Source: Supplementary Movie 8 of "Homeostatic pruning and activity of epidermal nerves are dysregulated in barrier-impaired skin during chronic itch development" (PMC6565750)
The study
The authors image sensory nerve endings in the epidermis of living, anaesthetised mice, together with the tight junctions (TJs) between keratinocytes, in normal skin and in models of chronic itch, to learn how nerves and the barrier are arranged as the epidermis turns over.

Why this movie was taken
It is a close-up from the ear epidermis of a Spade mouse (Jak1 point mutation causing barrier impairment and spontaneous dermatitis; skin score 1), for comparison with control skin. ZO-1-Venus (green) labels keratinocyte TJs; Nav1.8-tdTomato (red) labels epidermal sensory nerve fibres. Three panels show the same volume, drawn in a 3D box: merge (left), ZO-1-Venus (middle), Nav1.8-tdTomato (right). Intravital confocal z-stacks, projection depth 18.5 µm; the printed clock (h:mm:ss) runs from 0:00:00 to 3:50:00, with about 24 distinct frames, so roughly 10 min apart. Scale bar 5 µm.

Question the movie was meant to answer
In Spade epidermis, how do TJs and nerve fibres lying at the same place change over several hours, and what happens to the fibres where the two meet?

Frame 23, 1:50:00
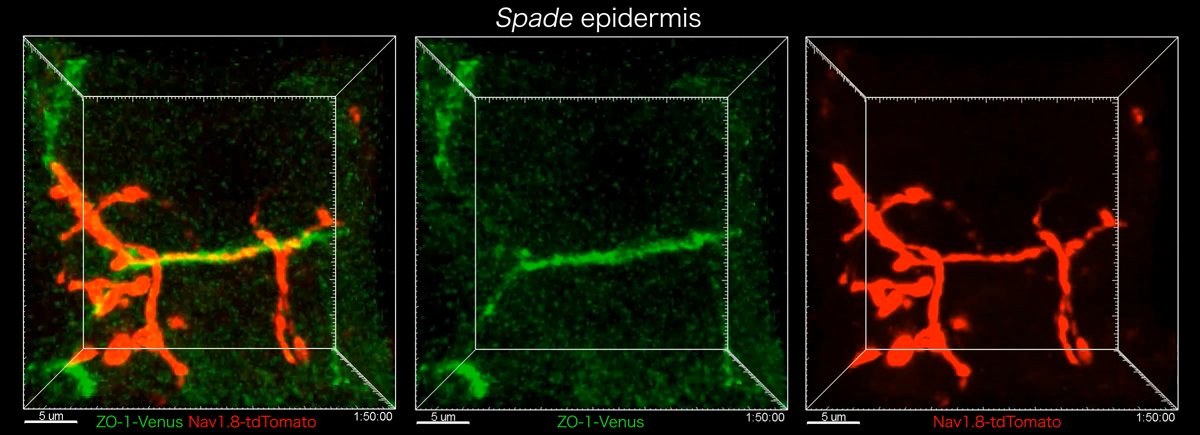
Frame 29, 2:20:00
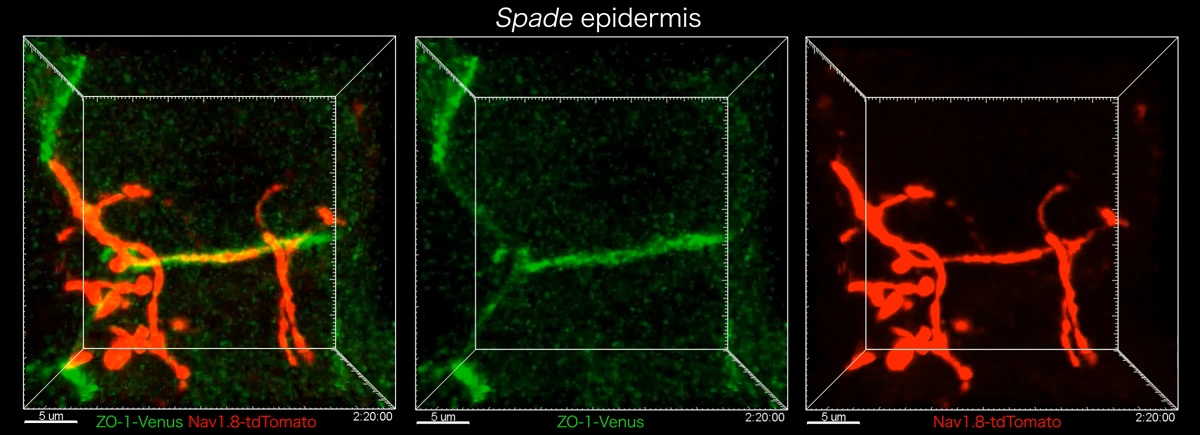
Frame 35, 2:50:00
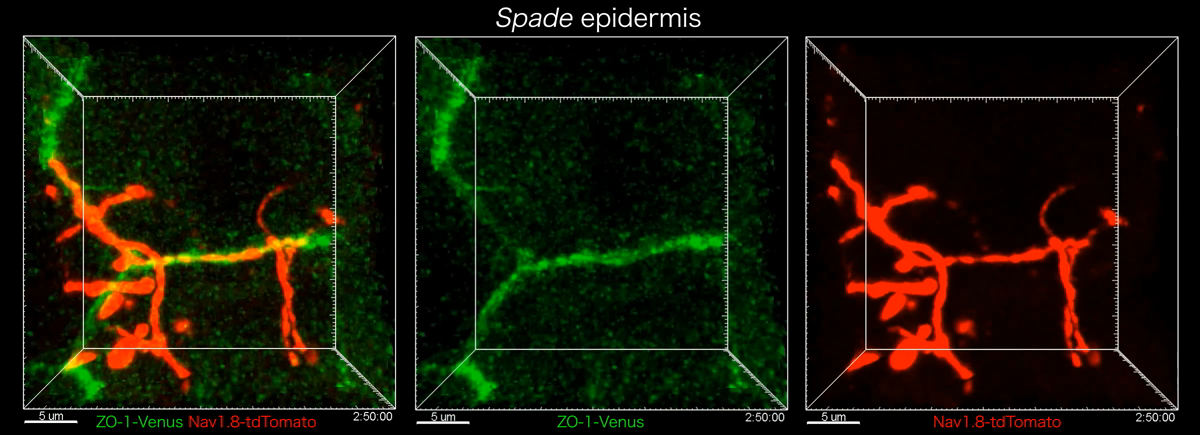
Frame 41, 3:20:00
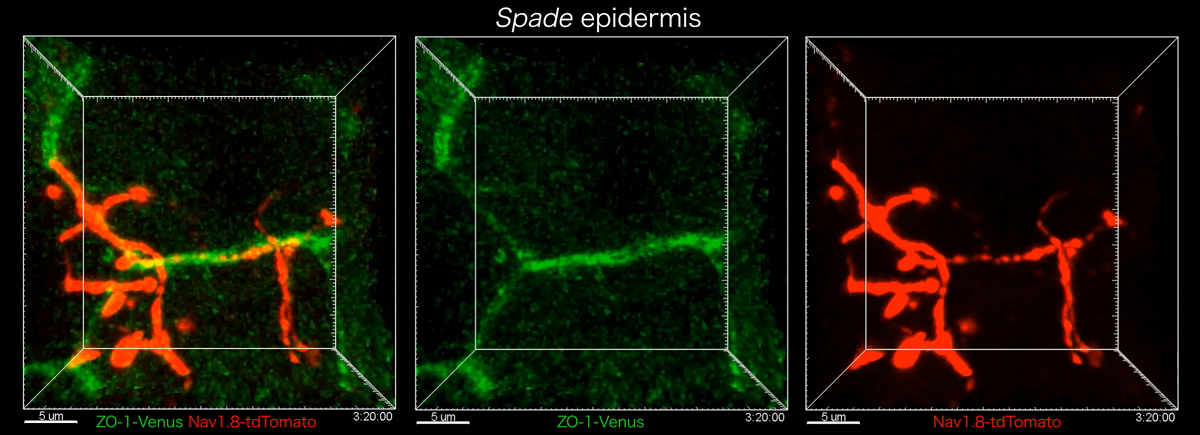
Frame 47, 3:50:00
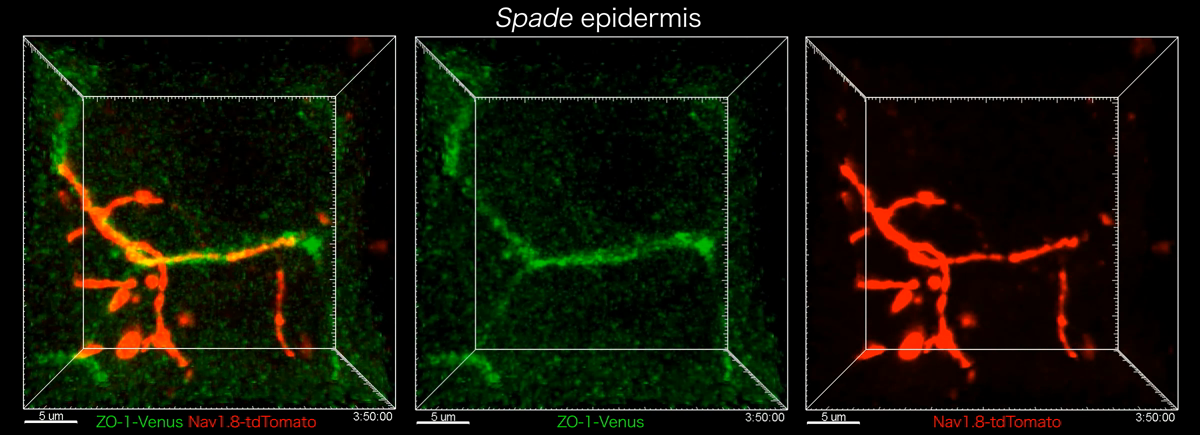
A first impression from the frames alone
A paired branch loses one strand within 10 min, then the other disconnects beside the junction. Frames: two strands are visible at 3:20 and one at 3:30, with a dim bulb left at the far end of the missing strand. The surviving strand still reaches the branch point through a thin neck at 3:30, a gap opens there at 3:40 and it widens by 3:50. The curved and outermost endings lose their visible links around the same time. Inference: this may be ordered pruning at one node, strand by strand, while the axon that feeds the node survives. It resembles selective removal of distal branches more than degeneration of the whole fibre.

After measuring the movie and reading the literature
One nerve strand vanishes; second break is doubtful
In one spot of one inflamed mouse ear, one of two side-by-side nerve strands disappears over about twenty minutes together with a curved fibre above it, and the apparent second break may only uncover a gap that a thinner view of the same spot in the paper already shows at the start.

What is missing comes first. There is no raw z-stack, no single-axon label, no footage past 3:50, and only one event in one field; none of five other movies gave an independent repeat.

The first reader saw a paired nerve branch lose one strand and then the other detach beside a tight junction. The first half is there. Two strands are separable at mid-branch until 3:20. The right one falls from 183 at 3:10 to 121 and 60, then disappears, and the second rendering in Movie 7 loses the same peak. The left strand keeps its brightness, 211-249, and the horizontal fibre brightens, so bleaching alone does not explain it. The neck dims at 3:30, opens at 3:40, and the gap reaches about 2 µm at 3:50.

The second half is doubtful. The paper's Fig. 4e shows this field in a thinner, 11 µm slab. At all four times shown, from 0 min on, its one visible strand already stops about 2 µm short of the horizontal fibre (by eye). The simplest reading is that the vanished strand lay at another depth and carried the visible connection, so its loss uncovered an older gap. Until 3:20 a fibre appears to run from the curved ending, across the horizontal fibre, into the branch; arc, neck and right strand then go together. The 'branch point' may partly be a crossing. Two things speak against this: the slab could simply omit the left strand's neck, and the gap widens after it opens. I put unmasking at 60% and a true second cut at 25%.

Nor is this shown to be a distal branch. Movie 7 shows both strands joining another fibre network below the crop, and both that network and the horizontal fibre remain. Which side fed which cannot be told. Local loss beside surviving neighbours is seen; ordered, strand-by-strand pruning of distal branches is not shown.

A depth artefact is not excluded. The field dims faster from 3:20 (0.92-0.94 per step), and both lost parts lay outside the thinner slab. No ZO-1 punctum marks the neck, so no mechanism is supported.

The source paper describes local pruning and its delay in Spade skin, and captions this movie 'without being pruned'. The late loss is not described, but it is one example of a process the paper names. Searches found no closer live-imaging study. Branch-by-branch dismantling is known for motor axons over weeks. Interest is low to moderate.

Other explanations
(1) Two-step pruning as first read: one strand lost, then the other cut at the node. For: thin neck at 3:30 and widening gap. Against: same gap at 0, 70, 160 min in the Fig. 4e slab. Not excluded, about 25%. (2) Depth exit or focus change: lost strand and arc left the stack. For: field-wide faster dimming from 3:20; both lost parts lie outside the 11 µm slab. Against: the horizontal fibre brightens and the left strand stays. About 25-30%, overlapping with the main explanation. (3) Bleaching or display scaling alone: total red in Movie 7 falls to 0.485 of start, but one strand goes while its neighbour stays; under 5%. (4) Lateral merging of the strands: the left peak gains no lasting brightness though saturation limits this; about 5%. (5) Retraction of the right strand towards the lower junction: the remaining bulb allows it and 10-min steps cannot separate it; about 10%.

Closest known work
Nearest: PMC6565750 (opened; source paper). Same: local fragmentation and loss of epidermal fibres with survival of neighbours, delayed in Spade skin. Differs: does not describe this pair or the late disconnection in this field. What is left as new is a single example. PMC6234026 (opened): asynchronous, branch-specific dismantling within single motor axons in ALS mice; same idea, but over weeks, at muscle, with sparse axon labelling. PMC9618144 (abstract only): developing touch neurons extend and prune cutaneous branches. PMC10791129 (abstract only): keratinocyte-nerve contacts in fixed human skin. Among the skin-nerve searches only the source paper was a direct live-imaging match.

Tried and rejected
Uniform bleaching as sole cause (horizontal fibre and left strand hold). Lateral drift: frame-to-frame shifts at most 0.5 px from 3:00 on, up to 2.9 px early. Spliced frames: only ordinary duplicates. A ZO-1 punctum at the neck at the moment of loss: green there falls from 52 to 39-36, no rise. Depth of each strand from perspective between Movies 7 and 8: strand positions were measured but the shift was too small for a dependable depth, so it is not used. A numeric gap measurement in Fig. 4e could not be run; it is by eye.

